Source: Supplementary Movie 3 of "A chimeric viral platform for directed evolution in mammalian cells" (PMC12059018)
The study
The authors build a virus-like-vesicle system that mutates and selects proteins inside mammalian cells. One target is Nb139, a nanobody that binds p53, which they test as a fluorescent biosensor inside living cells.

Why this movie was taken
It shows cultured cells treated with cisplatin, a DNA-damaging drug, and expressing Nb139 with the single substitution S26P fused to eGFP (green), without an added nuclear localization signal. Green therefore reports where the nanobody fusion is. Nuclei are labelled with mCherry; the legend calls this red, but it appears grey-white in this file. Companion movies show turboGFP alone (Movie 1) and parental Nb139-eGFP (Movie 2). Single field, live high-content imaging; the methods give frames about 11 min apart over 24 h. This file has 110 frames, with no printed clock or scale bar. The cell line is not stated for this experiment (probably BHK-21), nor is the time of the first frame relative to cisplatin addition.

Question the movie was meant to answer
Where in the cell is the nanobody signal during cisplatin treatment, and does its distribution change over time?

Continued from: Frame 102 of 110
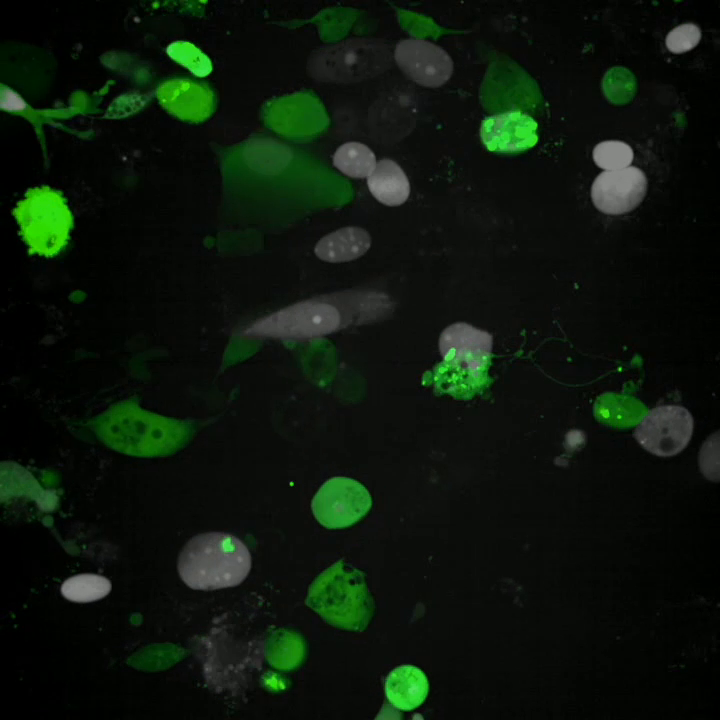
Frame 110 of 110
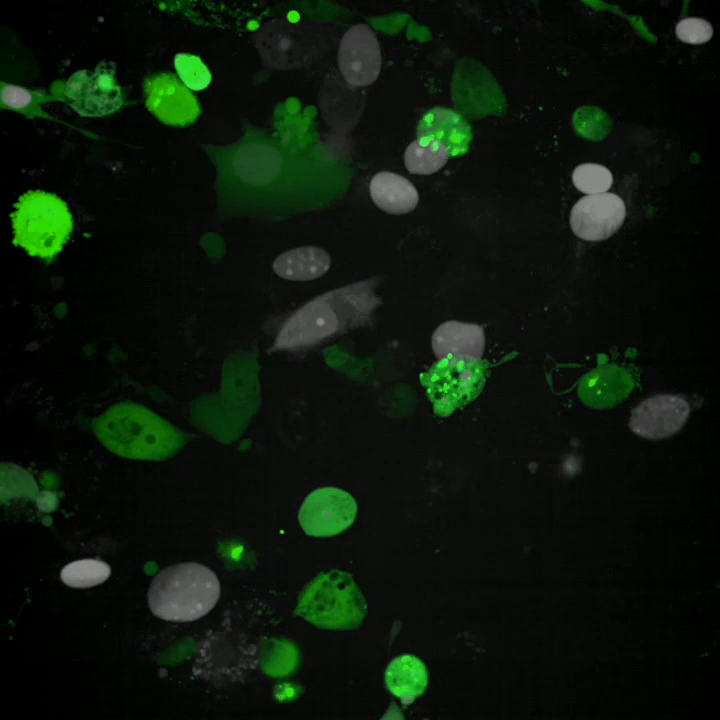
One cell of the smooth pair dies without first forming large nanobody aggregates or showing a clear nuclear shift. The upper cell, which had switched on expression during the movie, stays smooth for about 44 minutes, turns ragged within the next 11, then becomes a cluster of lobes that keep Nb139-S26P, as in apoptotic blebbing with membranes still largely sealed. Its spread partner, the former spindle cell, survives with diffuse signal, so conspicuous aggregation is not needed for death in expressing cells either.

The large pale nucleus slides away from the bright aggregate, which stays in its own small, dim cell body; this confirms overlap, not nuclear recruitment. Another mCherry nucleus leaves its neighbour and overlaps the remains of the large spread cell. Those remains lose much of their diffuse nanobody over the last hour while bright bodies persist, probably as failing membranes leak the soluble fusion, though focus may contribute.

The vacuolated cell's long thread parts within about 22 minutes, leaving a stub and a bent remnant near the small expressing cell, probably through rupture and recoil. The elongated mCherry cell shortens but has not collapsed, and the bright left-edge cell remains compact and spiky. The movie ends with death and aggregation varying between cells, and no general nuclear shift; p53 itself was not measured.

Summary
Nb139-S26P-eGFP moves as a mostly soluble protein, and its location should depend on nuclear-pore passage, binding and solubility. Times assume 11-minute frames and count from frame 1, about 20 h in total. At the start, the large spread cell holds nanobody in cytoplasm and nucleus. By about 3 h it forms cytoplasmic bodies that later coalesce, and by about 7 h it collapses into lobes; its remains stay visible, swelling and changing shape, to the end. From about 5 h two dark cells switch on expression. In one, the nucleus brightens relative to cytoplasm and, near 8 h, the fusion condenses into many puncta; the other stays smooth. Near 10 h a cell without visible nanobody loses its nuclear mCherry boundary within about 11 minutes and dies, and another collapses near 16 h. The upper-edge cell lobes by about 15 h, and the second newly expressing cell does so near 20 h without conspicuous prior aggregation. The bright left-edge cell slowly contracts from about 9 h. Expressing cells also bleb and die in the turboGFP movie, so nanobody is not required. Cisplatin probably contributes, but Semliki Forest virus replicons alone shut down translation and kill BHK-21 cells [PMC2194287], and no untreated cells are shown.

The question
Partly. In spread cells, Nb139-S26P fills both cytoplasm and nucleus (frames 1, 17, 50), with the nucleus roughly 1.1–1.4 times as bright as its surroundings in the best-measured cells and no steady rise in the spindle cell. turboGFP alone gives about 1.2 in one cell, so such an excess does not show p53 binding; thickness could produce it. One cell departs from this: the newly expressing compact cell goes from about 1.0 to 1.4 over roughly 2 h as expression rises, just before it fills with puncta (frames 34–46). The other redistribution is from diffuse signal to mainly cytoplasmic bodies in some cells. There is no population-wide move into nuclei. The display appears to show the brighter label at each point, so nanobody weaker than mCherry is hidden in bright nuclei. The movie does not measure p53 or show pre-treatment cells, so it cannot establish p53-dependent localization.

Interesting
1. The compact cell's nucleus brightens before puncta appear, while a neighbour switching on at a lower level stays diffuse. Crossing a solubility limit could explain the puncta; p53 binding could explain the nuclear phase. Parental Nb139 also forms cytoplasmic bodies, whereas comparable large bodies are not apparent in spread turboGFP cells in the frames compared, which points to the nanobody rather than S26P alone. I am confident of the order, not the cause. Test with p53 knockout, expression-matched turboGFP and parental controls, p62 and ubiquitin markers, and photobleaching recovery.

2. Some bright ovals persist without dividing. The central one grows about 60% in area between frames 1 and 110 while dimming by about 30%, as expected if a fixed amount of nanobody is diluted by swelling. It holds an mCherry-rich spot where nanobody dips, which fits a nucleolus or a small condensed nucleus. In the turboGFP movie a blebbing corpse rounds into a bright disc with dark gaps, so dead bodies are a serious alternative to nuclei. Test with separate channels, a membrane dye, a viability dye and z-stacks.

3. mCherry fills the cytoplasm of the lower-edge spread cell for many hours before it collapses, a second such cell survives to frame 110, and the turboGFP movie also contains spread cells like this. Leakage, incomplete import or excess mCherry could explain it, and its link to death is weak. Test with lamin and BAF reporters, a second nuclear-import cargo and a caspase sensor, with and without cisplatin.

